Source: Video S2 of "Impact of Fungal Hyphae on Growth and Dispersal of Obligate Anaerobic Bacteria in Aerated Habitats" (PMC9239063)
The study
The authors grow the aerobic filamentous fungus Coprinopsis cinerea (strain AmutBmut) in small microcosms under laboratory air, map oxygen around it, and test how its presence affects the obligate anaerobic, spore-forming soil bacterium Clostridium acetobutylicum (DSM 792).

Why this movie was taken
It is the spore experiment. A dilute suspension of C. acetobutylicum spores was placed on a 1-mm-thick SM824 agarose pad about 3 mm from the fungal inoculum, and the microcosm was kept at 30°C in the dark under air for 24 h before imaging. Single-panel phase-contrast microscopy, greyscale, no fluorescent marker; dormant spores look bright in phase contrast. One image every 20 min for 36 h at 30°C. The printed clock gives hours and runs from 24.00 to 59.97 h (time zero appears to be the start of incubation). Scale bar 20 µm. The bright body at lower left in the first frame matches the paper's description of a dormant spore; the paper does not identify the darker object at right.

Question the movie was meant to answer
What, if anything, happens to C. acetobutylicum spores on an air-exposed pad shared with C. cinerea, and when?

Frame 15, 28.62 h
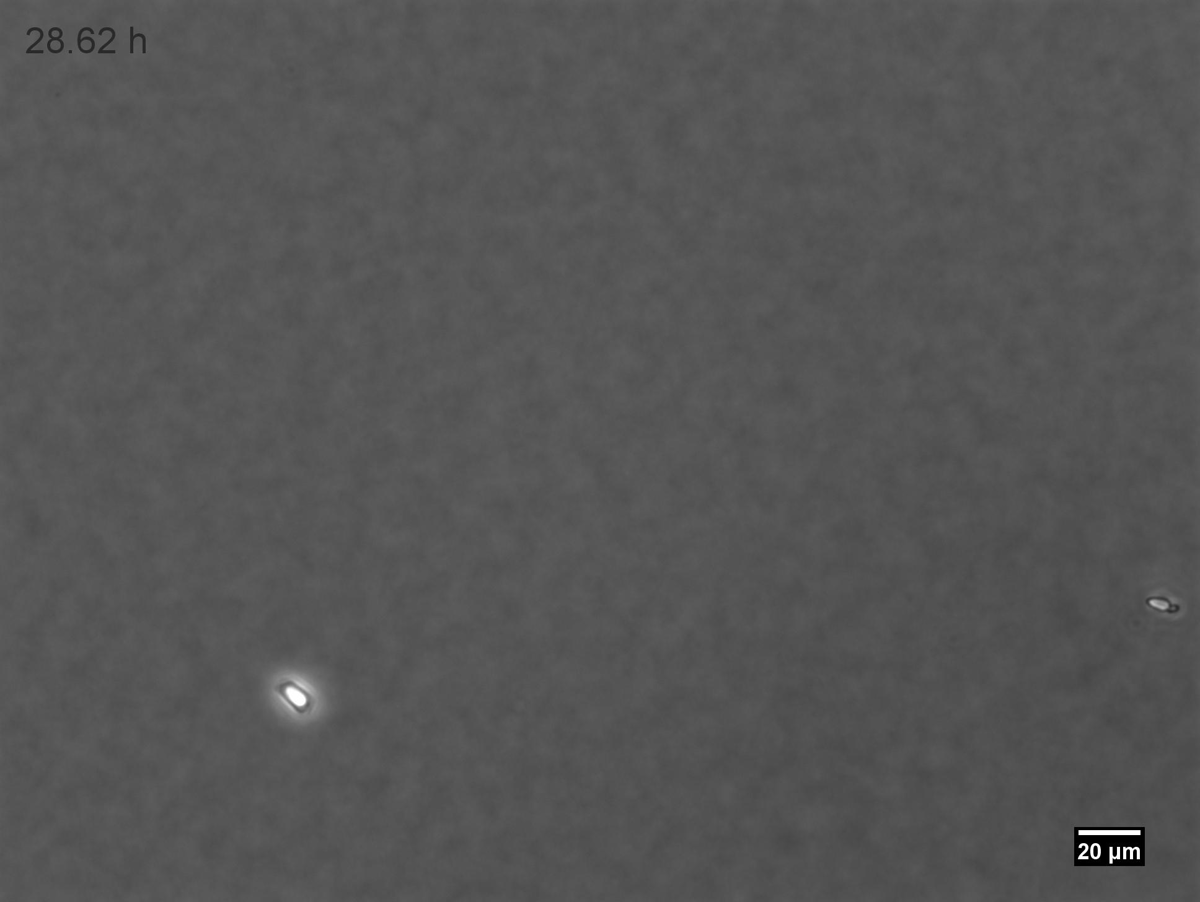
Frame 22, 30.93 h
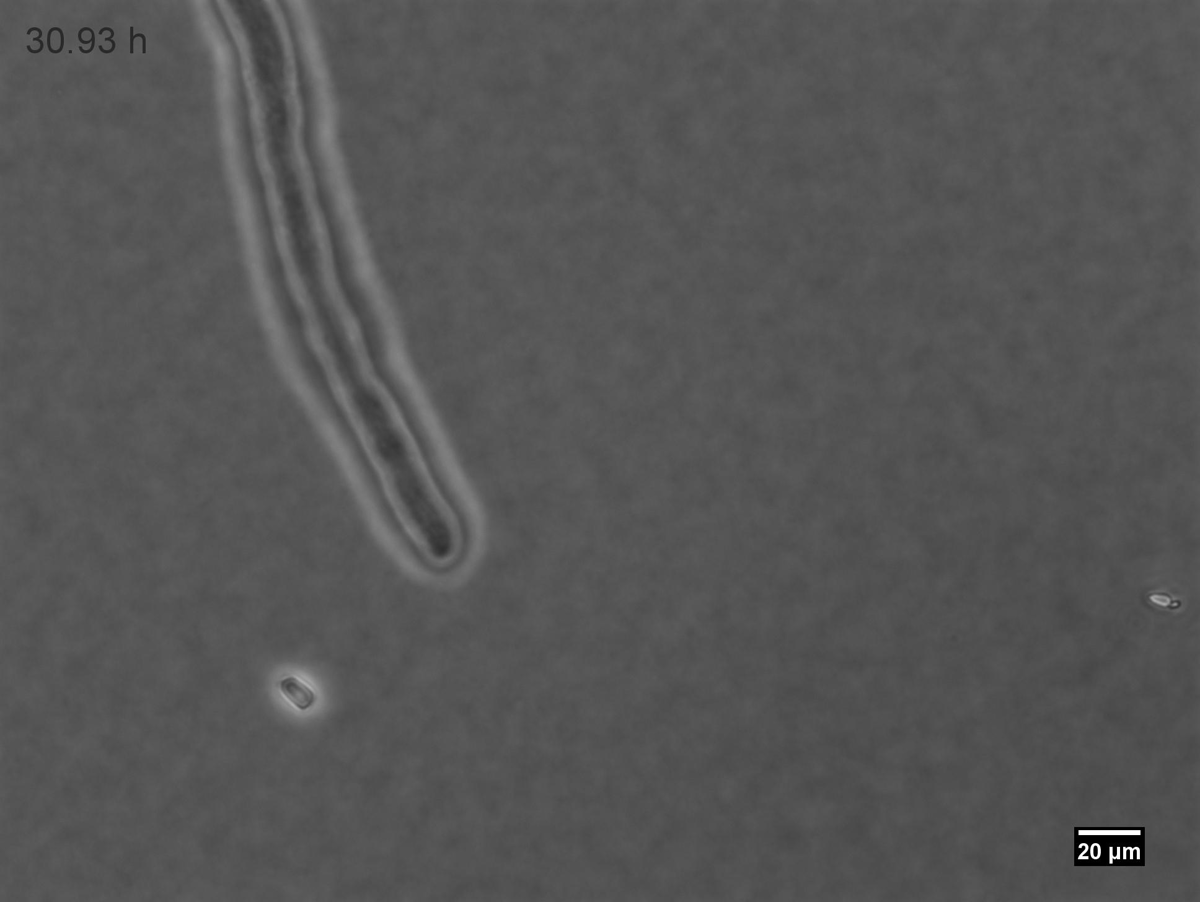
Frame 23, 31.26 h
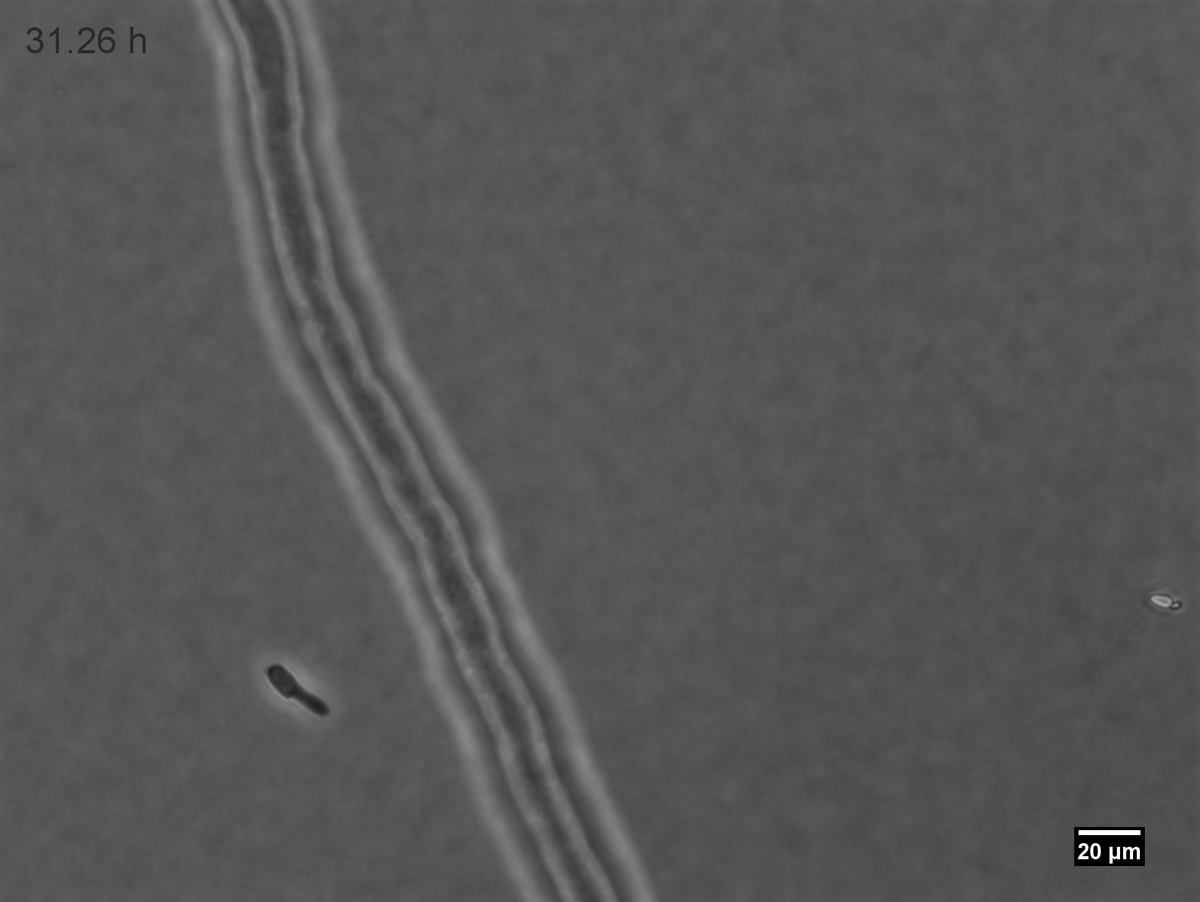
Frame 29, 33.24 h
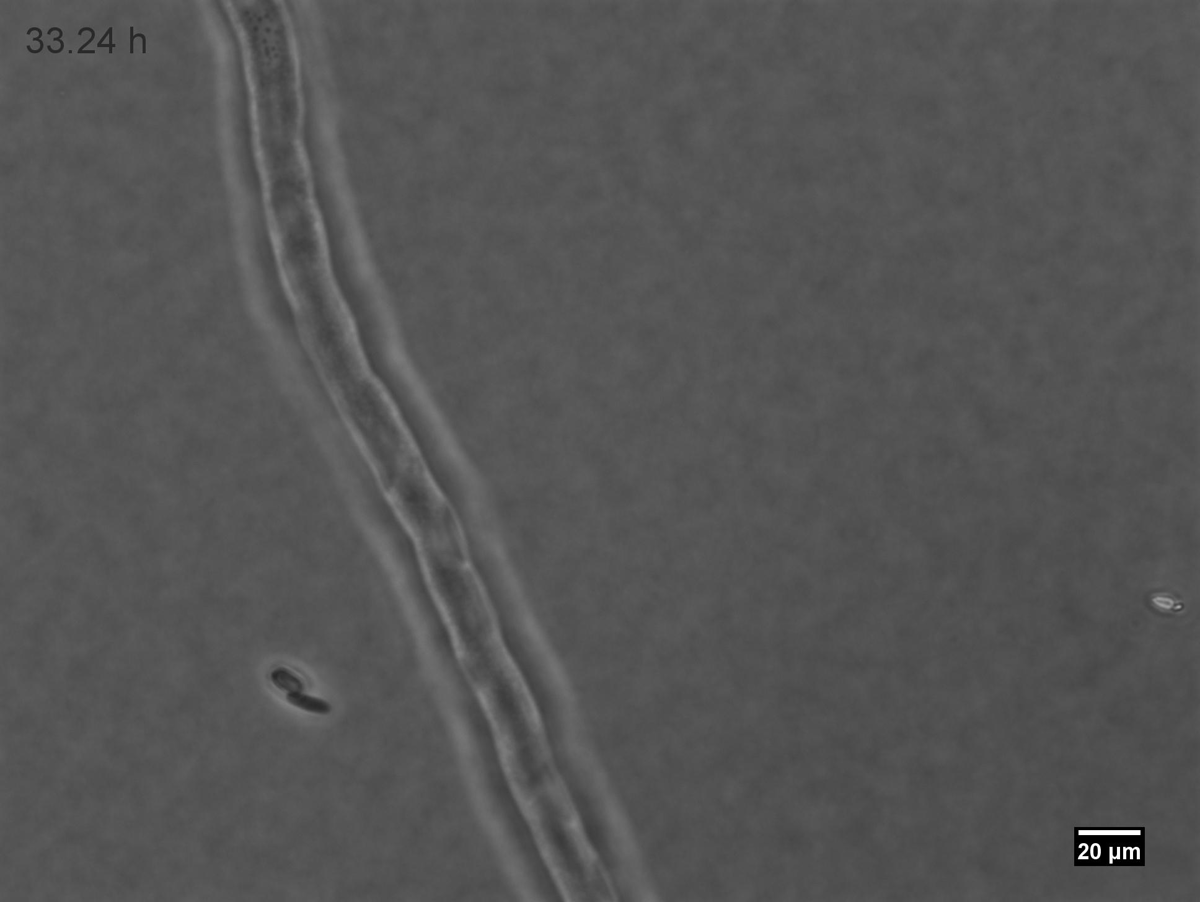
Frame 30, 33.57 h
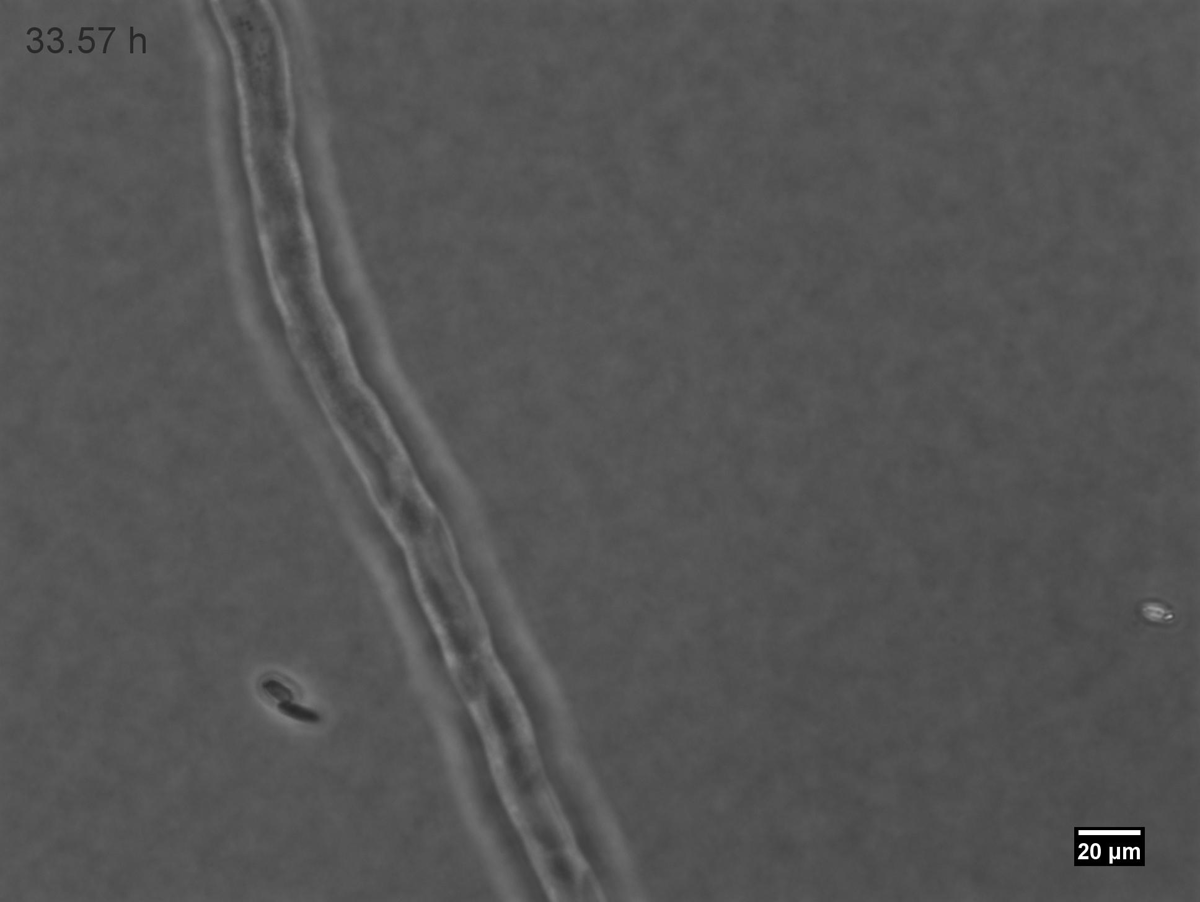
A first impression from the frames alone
The rod emerges within one 20-min interval and then stops. Seen: at 30.93 h the spore is grey with no rod; at 31.26 h a dark rod protrudes from one end; by 31.92 h it lies beside the shell, and its length hardly changes through 33.24 h. Established: outgrowth usually follows a period of renewed metabolism and synthesis. Inference: emergence this fast followed by arrest could be mostly hydration, swelling and mechanical exit through a polar opening, using stored material, with oxygen-sensitive synthesis blocked afterwards. That would make emergence a poor indicator of growth conditions.

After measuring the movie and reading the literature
A germinating spore ejects its cell, then pauses
One Clostridium spore near a fungal hypha released a rod between two pictures 20 minutes apart, and that single rod then barely lengthened for about six hours before growth picked up and a colony formed.

What cannot be tested comes first. There is one emergence in one movie, no oxygen reading at this spot, no anoxic time-lapse, no inhibitor and no wall label. The observation can be checked; its cause cannot.

The observation holds in 1 of 1 germinating spore. In frame 22 the spore is a closed grey capsule; one frame later a rod projects from one pole, and by the next it lies beside the shell. A second refractile body is equally sharp in both frames and the field hardly moved. The shell's rear moved back about 19 px while the leading end advanced about 16 px, so cell and shell pushed apart. The projecting rod is already as long as the later free rod.

Some measurements count against the first reading. The bright core began to shorten and widen about two hours earlier, so there was time for synthesis. The rod is 25-40% longer than the shell's lumen, so some wall extension is possible. Over the claimed window, frames 24-29, the growth estimate is 1.1 +/- 5.9% per hour, too loose to call a stop. The firmer evidence is frames 30-43: 1.9 +/- 0.5% per hour, slow but not zero. Growth later rose to about 7% and then roughly 39% per hour.

A mechanical exit is reasonable: by rough arithmetic the rod and the lumen have similar volumes, so change of shape might suffice. It is also familiar. B. subtilis shows a jump in area when it bursts its coat, and C. botulinum Group II reportedly bursts out before elongating, although C. sporogenes leaves slowly through its polar opening.

Residual oxygen and an ordinary lag explain the pause about equally well. C. difficile may be held before outgrowth in air, and the oxygen-free zone expanded in other microcosms; but the authors take germination as evidence that the site was already anoxic. The reader's suggestion that emergence poorly reports growth conditions is weakened by the no-fungus control, which stayed bright for 60 h, and by the second body, which had not germinated by about 58 h, though its identity is unknown.

The paper reports the rapid emergence but skips from 32 h 20 to 45 h 40, leaving out the plateau. Its figure times run about an hour ahead of the movie clock, and the movie's 20 um bar should probably read 5 um. What is left as new is one measured pause in one cell. The useful test is many spores at short intervals under uniform anoxia and measured oxygen steps.

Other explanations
1. Rod already out but out of focus at frame 22: ~4%. Equal sharpness and a closed shell outline.
2. Emergence length driven mainly by new protein and wall synthesis: ~25%, not excluded. FOR: ~2 h of prior change; rod longer than lumen; the standard order puts synthesis before outgrowth. AGAINST: similar volumes, little growth afterwards.
3. Plateau created by the shell hiding the rear of the rod: ~10%. Lower-edge length is also nearly flat (33.6 px, 1.5 +/- 0.9 %/h, frames 30-43) and detects growth in frames 48-56.
4. Ordinary lag unrelated to oxygen: ~40%. B. subtilis needs 254 +/- 34 min from phase-dark to first division under its own conditions, so hours of delay are not abnormal in themselves.
5. Emergence independent of growth conditions: opposed. Without fungus the spore shown stayed bright for 60 h in air (Fig. S4), the text says none germinated, and the second body here never germinated even while the colony grew.

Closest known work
Nearest: PMC4521118 (opened), C. sporogenes cells leave by an aligned polar opening and leave a shell; it cites unpublished C. botulinum Group II cells that appear to burst out before elongation. Differs: electron microscopy, other species, slow exit in its own strain (evidence against fast exit being general), no pause measured.
PMC3607599 (opened): single B. subtilis spores show a 'jump-like' area increase at bursting from the coat; oxygen needed for outgrowth, not germination. Differs: aerobe, no pause described in passages read.
PMC2924393 (opened): C. difficile germination starts in room air and may be held before outgrowth. Differs: killing assays; block placed before emergence.
PMC9132810 (opened): aerobic Bacillus germinates without oxygen but is said not to enter outgrowth.
PMC10117790 (opened): review of stages and the protein-synthesis dispute.
PMC5661016 (opened): single C. sporogenes spore germination; no outgrowth in passages read.
Left as new: one measured post-emergence plateau, then resumed growth, in one C. acetobutylicum cell beside a fungus.

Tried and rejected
Focus change, field shift or splice as the source of the rod: rejected. Whole-mask span mixes sliding with lengthening; replaced by rod-axis profiles. Centre-line values after frame 46 are unreliable (they fall to 37 px under the shell) and were not used. Literal arrest rejected: frames 30-43 grow slowly, and frames 24-29 alone cannot exclude ~7 %/h. An eye-placed recoil estimate was replaced by a measured one. Ten searches: none of the titles and openings returned described such a pause, which is weak evidence of absence.

